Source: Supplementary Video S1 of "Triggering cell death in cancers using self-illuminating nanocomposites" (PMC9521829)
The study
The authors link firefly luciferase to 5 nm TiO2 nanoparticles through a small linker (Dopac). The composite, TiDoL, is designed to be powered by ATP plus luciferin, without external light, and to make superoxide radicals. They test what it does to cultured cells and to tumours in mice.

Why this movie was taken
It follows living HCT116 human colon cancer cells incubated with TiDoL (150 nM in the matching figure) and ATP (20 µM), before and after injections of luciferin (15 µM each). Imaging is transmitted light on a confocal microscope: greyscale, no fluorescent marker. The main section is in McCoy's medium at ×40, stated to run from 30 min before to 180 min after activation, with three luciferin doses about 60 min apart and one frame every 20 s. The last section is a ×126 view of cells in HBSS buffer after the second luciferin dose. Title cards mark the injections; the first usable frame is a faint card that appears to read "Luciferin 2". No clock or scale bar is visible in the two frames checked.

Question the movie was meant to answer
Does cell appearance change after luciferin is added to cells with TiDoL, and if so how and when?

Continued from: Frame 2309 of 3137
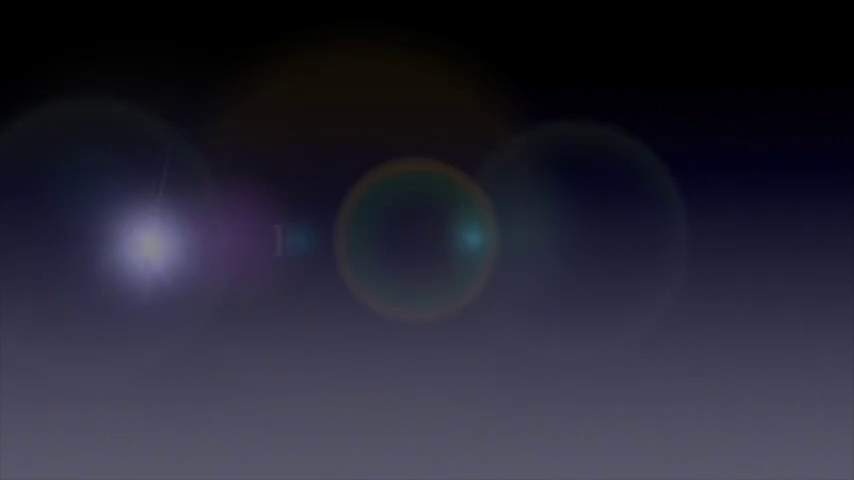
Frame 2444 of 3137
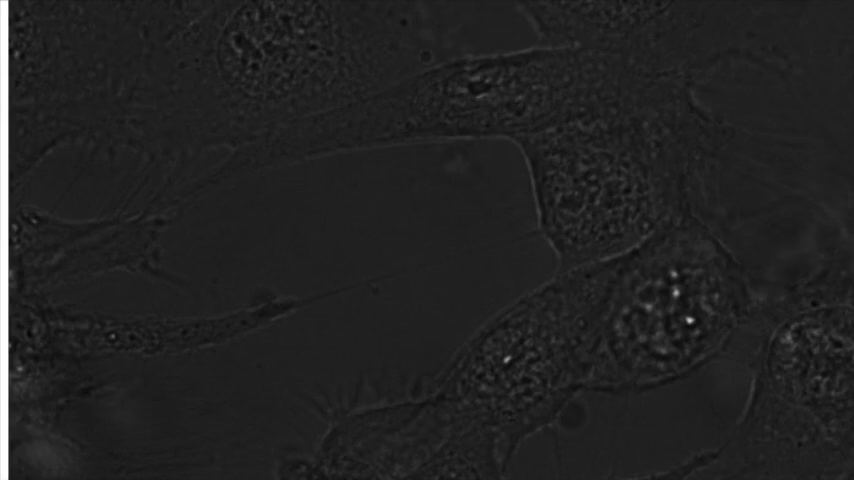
The cells now appear at higher magnification, still contracted and joined, with their margins held as smooth arcs around a bare gap. In other adherent cells, such arcs form where tension along the edge is anchored by adhesions at its ends. A tapered cell sends a very thin fibre across the gap, and short fibres fringe other margins, consistent with earlier retraction.

Nuclei are finely to coarsely granular, and one compact cell contains bright specks. These could be clumped chromatin or refractile vesicles, which transmitted light cannot separate. Outlines remain intact, so gross lysis is absent here. A small dark, round body beside the lower cells is already present, so it cannot count as new budding. No clear spheres line the margins yet.

The card says only "Budding zoomed", naming neither dose nor buffer. Nuclei are about three times larger than before, which matches the stated step from ×40 to ×126, so this is probably the HBSS culture around its second dose and not a later stage of the earlier field. After a few normally lit frames, the light drops by about half while the cells keep their places. A fade-in would come first, so a blocked light path, perhaps during injection, is more likely. If so, this view is close to a pre-dose reference.

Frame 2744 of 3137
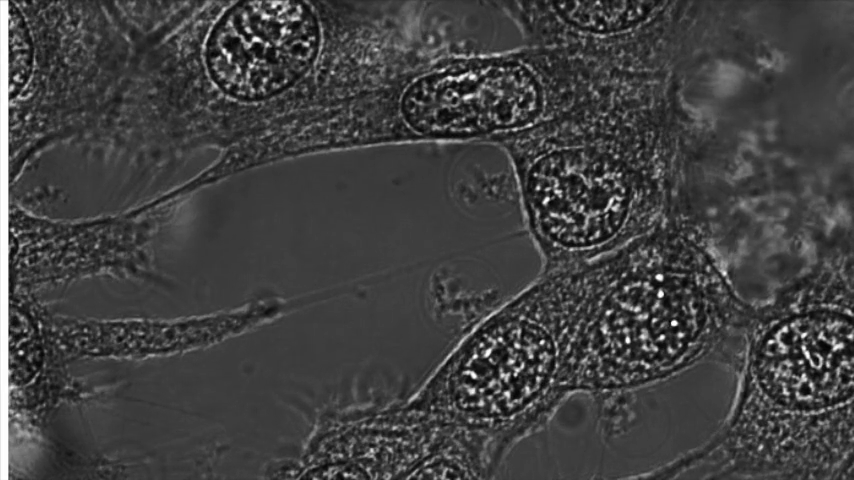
The cells now bud in plain view. Clear, thin-walled spheres swell from smooth margins beside the compact cell, its lower neighbour and the cell above, one widening about one and a half times before it stops. They are optically empty at first; only afterwards do granules appear, scattered within the outline, and then gather into clumps at one side. This order suggests that organelles or protein enter an existing bleb through a failed cortex and then coagulate. TiDoL aggregates landing on the spheres remain possible, but would not be expected to keep within their outlines. None of these blebs retracts, so passive swelling remains likelier than myosin-driven blebbing.

Nuclei across the field also gain sharp rims and coarsely clumped contents, beginning before most spheres appear. Nuclear condensation and early necrosis could both do this, and an early focus shift exaggerates it, but the nuclei do not clearly shrink or fragment as in late apoptosis. Most change comes early, then nearly stops, while the tapered cell keeps its fibre and margins stay arched.

A blurred granular mass spreads over the cells on the right within a few frames of the brief dimming. Its sudden arrival out of focus fits floating aggregates or debris better than a growing bleb. The dark round body beside the lower cells barely changes, so it is not new budding.

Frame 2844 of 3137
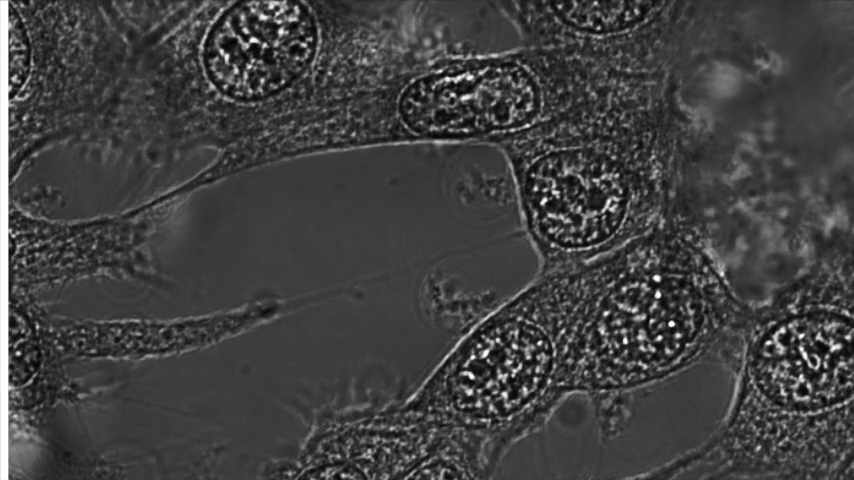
The blebbed cells now seem almost frozen, apart from a slight drift of the whole field. Inside the nuclei, coarse clumps keep their pattern, including a curved loop in the nucleus at the far right, while nuclear size and outline hold. The chromatin therefore does not progress to the shrinkage or fragmentation of late apoptosis here.

The bright specks in the compact cell also keep their spacing. Vesicles in living cytoplasm usually jiggle or travel along microtubules, so clumped chromatin or trapped granules become likelier than mobile vesicles. The clumps within the blebs hold their shape too, as expected if protein and organelles have coagulated into a gel, though aggregates stuck to the dish would look the same.

The fibre still spans the gap and its margins stay arched, so shape may now persist without active myosin. Stalled, dying cells fit best, but the culture time covered is unknown and a short interval could also look still.

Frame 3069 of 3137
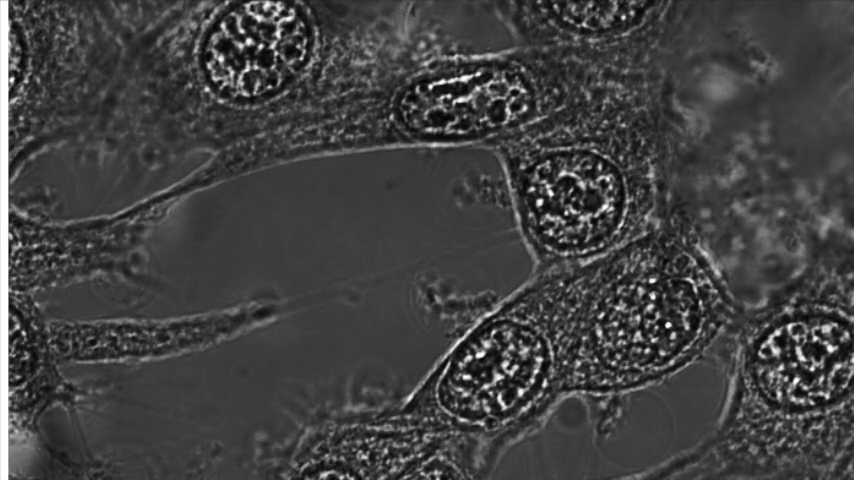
The cells remain stalled: margins stay arched, the tapered cell keeps its fibre, and nuclei neither shrink nor fragment. The three bright specks in the compact cell keep the same spacing as they dim, so they remain trapped rather than being carried along microtubules. This extends the case for a dead or dying, fixed-looking cytoplasm, though a short culture time could still explain it.

Nuclear texture does shift gradually. The curved loop I used as a landmark in the far-right nucleus breaks into separate clumps, and several rims thicken. Chromatin may still be condensing, but fringes near the dish blur and the specks dim over the same interval, so a slow focus drift probably accounts for much of this.

The clumps beside the margins become narrower, while the thin walls around them fade but can still be traced in the same places. Because these spheres were clear before anything appeared inside them, their walls are unlikely to be mere diffraction rings around TiDoL or debris. Coagulated contents drawing together inside persistent blebs fit better. Late on, a blurred body comes to rest near the lower cells without touching a visible stalk, probably drifting material.

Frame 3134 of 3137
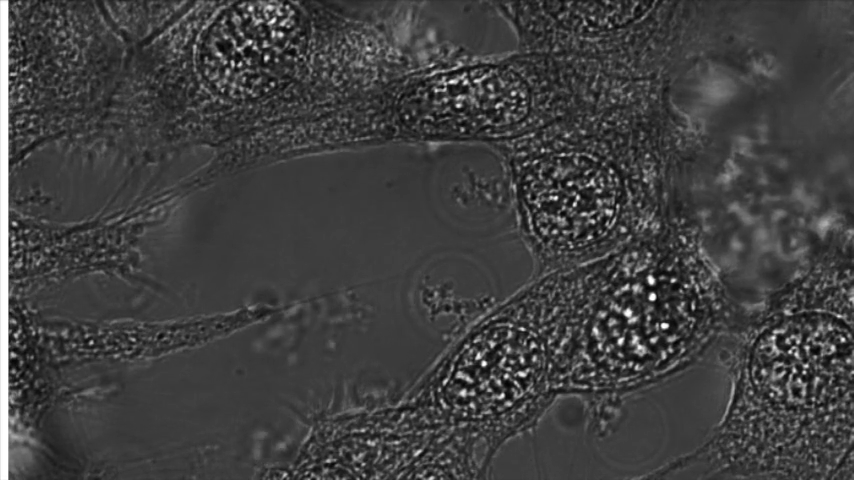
The cells stay stalled, but granular material drifts down into the gap beside the tapered cell. A faint blur near its tip moves, spreads into a loose cluster and sharpens over successive views as it nears the focal plane. It lies beside the fibre with no visible membrane or stalk to a cell, so settling aggregates of TiDoL or released cell debris fit better than an attached bud.

All nuclei lose their thick rims and coarsest clumps in one or two quick steps, while the compact cell's specks brighten in the same pattern. That synchrony indicates refocusing or a cut, not chromatin recovery, and shows that the late rim thickening was largely optical. It does not erase the coarsening seen as the blebs first formed. The same refocus brings thin walls back around the older clumps, still wider than the clumps and in the places where clear spheres first swelled. This supports filled blebs that have neither retracted nor come away.

Fringing fibres and arched margins persist, so contraction outlasts budding here. Loss of viability and its cause remain unproven without a permeability dye and controls.

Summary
HCT116 cells keep their shape through actomyosin tension, dish adhesions, cell-cell junctions and ion balance. TiDoL is designed to stress them by using luciferase's ATP-driven reaction to make superoxide, which transmitted light cannot show. Times are movie frames, because no clock links them to culture time.

With TiDoL alone the cells form a flat, nearly gap-free sheet (121–253). After "Luciferin 1" gaps open and many cells round up (379–733). After the "Luciferin 2" card the islands contract further (864–1314): margins become concave, gaps widen, straight fibres are left behind, and a granular cell pulls away from its neighbour. Many junctions hold. Under the "ATP does not disturb cells" card (1539–1824), the cells stay contracted without obvious further response. After the "Luciferin 3" card, nuclei coarsen first (from about 1954), then clear spheres swell from many margins (from about 1981), do not retract, and persist until the cells leave view just before 2309. Passive swelling fits better than active blebbing.

The "Budding zoomed" view (2444–3134) shows clear spheres growing from cell margins (2461–2521), then filling with granules that clump. Late changes in nuclear rims there follow focus.

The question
The movie answers yes for appearance, and only partly for when and why. Compared with the flat sheet before luciferin (121–253), cells contract after card 1 (379–733) and further after card 2 (864, 999, 1014, 1314). Nuclear coarsening and blebs follow card 3 (1954 compared with 2254). The nuclear change there is not focus alone, because a refractile fragment among the cells keeps its contrast. A bright patch crossing the field at about 1513–1519 probably marks handling under the ATP card, and no shape change follows, which weakly supports luciferin as the missing trigger. These cells were already contracted, however.

The paper's companion movie (Video2) repeats the pattern: HCT116 cells with a C225-linked TiDoL gain coarse nuclei and clear spheres after luciferin, and granules later appear in the spheres. YAMC immortalised colon cells given the same construct and luciferin do not obviously do so. This argues against luciferin handling alone, but the cell line differs too, so it is not a strict control.

The movie cannot give delays in minutes, separate the third dose from accumulated damage, or show that superoxide is the cause. Death is unproven.

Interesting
First, cells lose spread area while many junctions survive. Matrix adhesions may fail before cadherin contacts, or tension may simply rise. A fibre that swings free and curls up (1279–1345) suggests some anchors do let go. I am confident of the pattern, not the mechanism. Imaging paxillin and E-cadherin, with traction-force measurements and a ROCK inhibitor, would separate these.

Second, nuclei coarsen before the blebs appear (1954–1981). ATP loss compacts chromatin in other cells (PMC3694102), so energy failure could precede membrane failure; ion entry or diluted cytoplasm could look alike. I am confident of the order, not the cause. An ATP sensor, a DNA dye and propidium iodide, tracked per cell from before dose 1, would tell, with superoxide dismutase or luciferase-dead TiDoL as controls.

Third, the close-up spheres are clear before they fill (2461–2744). Organelles or coagulating protein may leak in through a failed cortex, or TiDoL may collect there. I favour leakage with moderate confidence. The loose cluster beside the tapered cell at the end (3134) is different: it drifts in and settles, so aggregates or debris are likelier. Fluorescent TiDoL, a membrane dye, an organelle marker and z-stacks would distinguish them.

